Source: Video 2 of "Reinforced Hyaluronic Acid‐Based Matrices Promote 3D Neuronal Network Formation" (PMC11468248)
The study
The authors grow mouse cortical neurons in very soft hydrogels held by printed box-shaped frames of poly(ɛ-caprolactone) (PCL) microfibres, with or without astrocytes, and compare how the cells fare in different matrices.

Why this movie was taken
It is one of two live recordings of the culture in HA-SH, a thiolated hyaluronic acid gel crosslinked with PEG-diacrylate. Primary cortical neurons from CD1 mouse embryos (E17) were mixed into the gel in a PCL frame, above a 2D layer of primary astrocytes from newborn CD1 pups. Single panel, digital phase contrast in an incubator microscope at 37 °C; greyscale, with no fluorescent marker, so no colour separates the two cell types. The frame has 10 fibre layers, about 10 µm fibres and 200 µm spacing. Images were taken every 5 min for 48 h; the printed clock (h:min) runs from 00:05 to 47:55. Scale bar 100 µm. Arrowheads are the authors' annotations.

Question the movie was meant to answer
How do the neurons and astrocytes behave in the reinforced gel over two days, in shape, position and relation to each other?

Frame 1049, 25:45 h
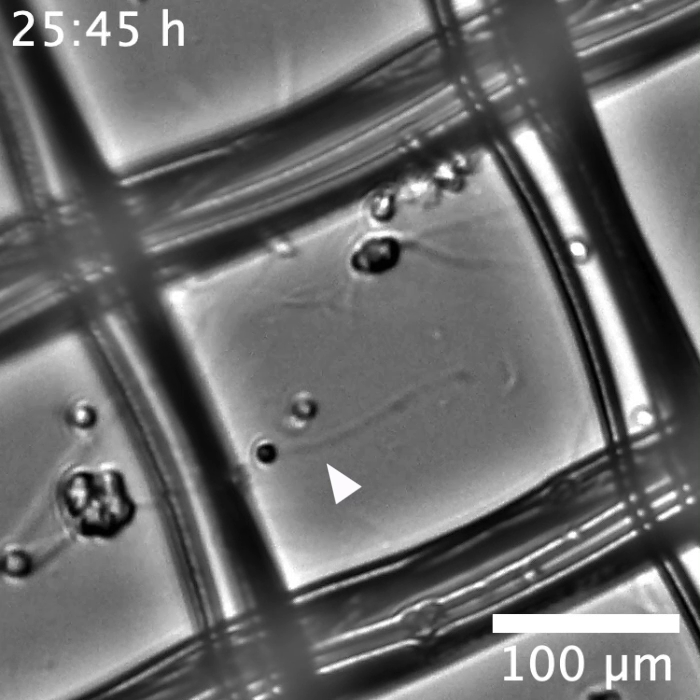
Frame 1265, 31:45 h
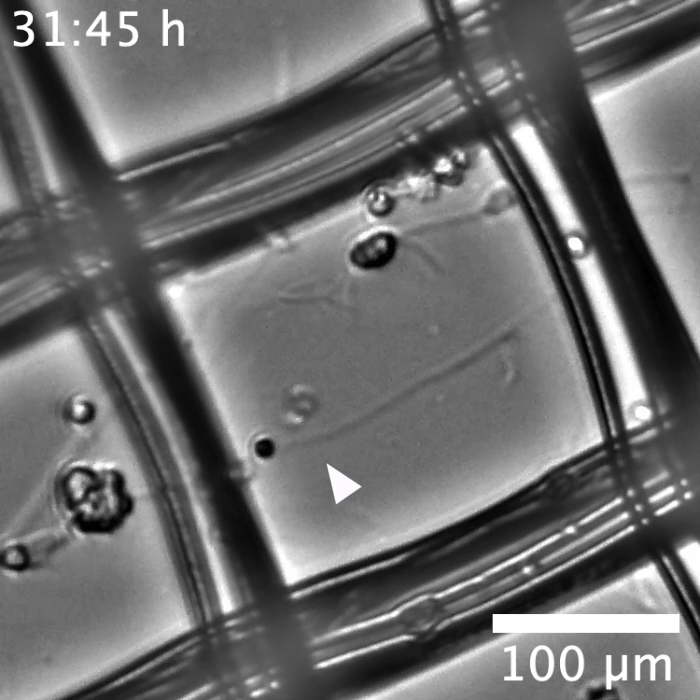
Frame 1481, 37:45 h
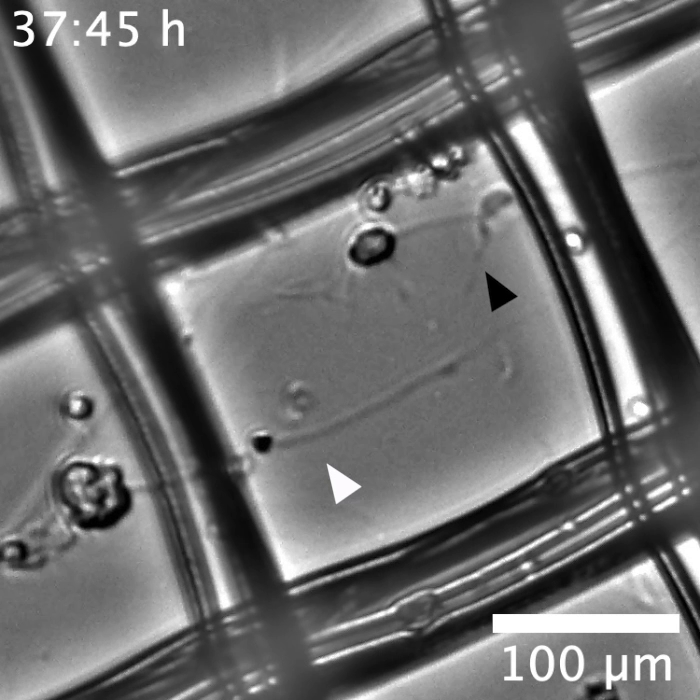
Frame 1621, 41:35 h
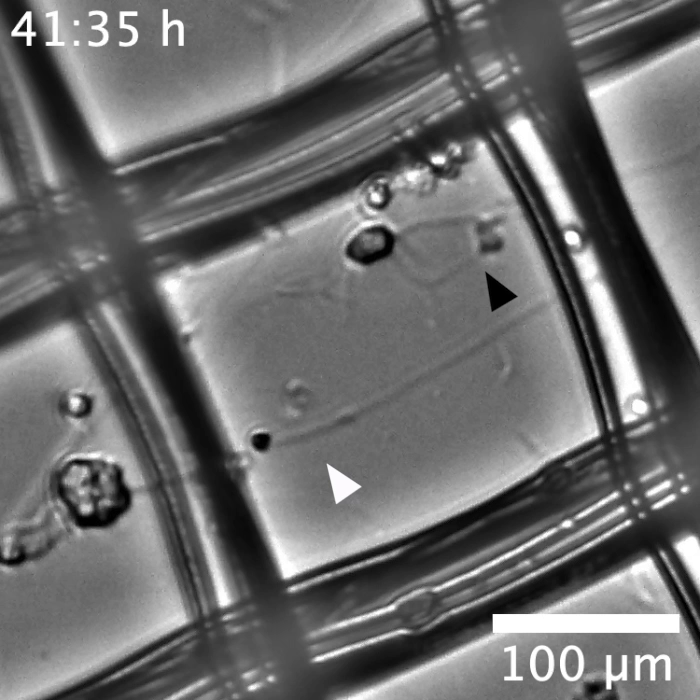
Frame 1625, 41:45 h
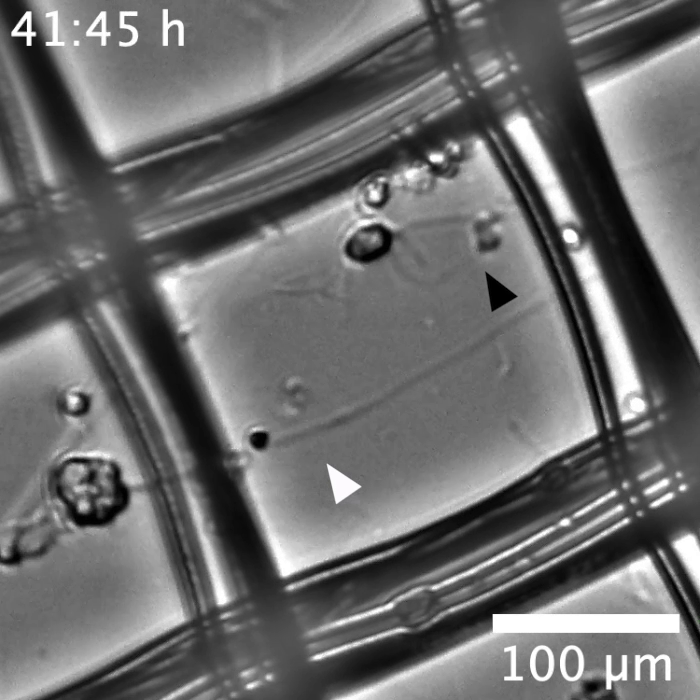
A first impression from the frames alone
Swellings that repeatedly travel outward along the neurite may be growth cones of follower axons. Frames and notes: dark swellings move base to tip around 24:50-27:30, 30:35-31:30, 34:15, 36:20-38:10 and 41:30-43:05, a few hours apart, at about 40-70 µm/h where measured. The neurite's own tip advanced at about 27-43 µm/h. Established: actin waves in hippocampal neurons are reported at 2-3 µm/min, clearly faster (PMC4805541, cited in the notes). Inference: if the shaft comes from the multi-cell aggregate, later axons could be growing along a pioneer, so that each swelling is a follower's growth cone. That fits the speed, the recurrence, the merging with a paused tip and the stall of one swelling near 145 µm. The notes considered only waves, cargo or varicosities. Slow actin waves remain a live alternative, especially for the 70 µm/h swelling.

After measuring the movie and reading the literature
Moving swellings may be follower nerve-fibre tips
In one unlabelled nerve fibre in a soft 3D gel, dark swellings crawl outward, and three of five thicken the outer part of the fibre behind them, as later fibres following a first would, but the part near the cell does not thicken as that idea needs.

What cannot be tested comes first: nothing is labelled, so the number of axons in this shaft is unknown, and the test for a thickness step along the whole shaft was mixed.

The swellings themselves are real. A kymograph of the registered shaft shows the pioneer tip leaving near 22.7 h and five later fronts moving outward. Their main runs go at 44-76 µm/h, within the pioneer tip's own 35-83 µm/h. Static debris and a lateral strip show that focus and drift do not make them.

Three of five, A, C and D, look like growth cones following an earlier axon. A parks for two hours at 60-81 µm while the pioneer tip is parked at 105 µm. C stalls for over two hours near 140 µm and then backs up. D has a thick shaft behind it, a thin line ahead and a tip that leans off that line. In chosen windows of the outer shaft, darkness rises by 51, 56 and 59 units after A, C and D, and falls by 89 on retraction; plateaus vary by 10 or less.

Testing every position weakens this. The steps persist in the outer half, but rank only at the 75th-94th percentile of the shaft's ordinary changes. Near the base A leaves almost none, and after C the inner shaft is thinner than the outer one. A follower coming from the cell or aggregate should thicken the whole path. The thin line ahead of D also fades nearly to background, as expected if one axon retracted, left a remnant and regrew. That rival does not easily explain A, where two swellings coexist.

Actin waves run at 2-3 µm/min, one to three per hour, with transient widening. Fronts at 0.7-1.4 µm/min that park for hours or retreat fit poorly, but volume shifting within one axon would fit the thick outer shaft. E is brief with a half-size step and may be a wave; B is ambiguous and may be the start of C.

A tract links the multi-cell aggregate toward the dark cell, so several axons could enter, but the PCL fibre hides any crossing. Video 1 has a stalling, retracting tip but no follower: one neurite, one movie.

The paper's text, supplement and HA-SH figures do not describe the swellings. Growth cones moving along earlier axons are known. I put the follower reading at about even odds: a possible new case of a known behaviour. Sparse two-colour labelling with an actin marker would decide it.

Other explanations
1. One axon whose tip or thick part retracts, leaves a thin remnant and regrows along it: about 25%.
For: the 34-36 h retreat followed by D; the fading remnant ahead of D; no step at the base; Video 1 shows a retraction.
Against: at A the outer tip is still present at 105 µm while A is parked at 60-81 µm.

2. Actin-wave-like swellings or redistribution of volume within one axon: about 20% for A, C, D; about 50% for E.
For: outward and growth-cone-like; A merges with the tip before it advances; thickening of the outer shaft while the inner thins after C fits moving volume.
Against: published waves go 2-3 µm/min, 1-3 per hour, with transient widening; here 0.7-1.4 µm/min, hours apart, parked over 2 h, one retreating. Published values are from 2D hippocampal culture.

3. Collateral of the same cell following its own shaft: part of the 50% follower reading; cannot be told apart without labels.

4. Cargo, varicosity or degeneration bead: about 4%. Does not predict thick-behind, thin-ahead parked fronts.

5. Focus, drift or compression: about 1%.

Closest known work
Nearest opened: PMC2278142 (passages), zebrafish nucMLF: labelled growth cones imaged fasciculating along a neighbouring axon, mean growth 14 µm/h. Same: a growth cone on an earlier axon. Differs: in vivo, labelled, different species, no calibre steps.
- PMC5478281 (passages): mouse olfactory explants; states that growth cones are thought to latch onto and move along axon shafts, and itself shows shaft zippering. Same: live bundling of embryonic mouse axons. Differs: 2D, side-by-side zippering.
- PMC4805541 (passages): actin waves, 2-3 µm/min, 1-2 per hour, transient widening. Main wave rival.
- PMC5741660 (passages): actin waves, 2-3 µm/min, 2-3 per hour, tip retracts to meet the wave. Same look; differs in speed, spacing and parking.
- PMC5372798, PMC13753874: search openings only, not opened.
What is left as new: only the setting (unlabelled mouse cortical neurite in fibre-reinforced soft gel), and only if the follower reading holds.

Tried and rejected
- Claim that the shaft goes through 1, 2, 3, 1, 2 equal units: dropped. It holds for chosen outer windows but not near the base.
- Aggregate-to-cell tract kymograph: PCL fibre bands hide it.
- Kymograph near the upper cell: did not follow a stable neurite and crossed the arrowhead overlay.
- Video 1 NE neurite: left the sampled line.
- Profile width: mostly about 4 µm, at the optical limit, so not usable as thickness.
- Moving behind/ahead step: A +14 (sem 4), B +24 (5), C +36 (20, n=7, only 57% of frames positive), D +61 (7), E +48 (12). C fails this version.

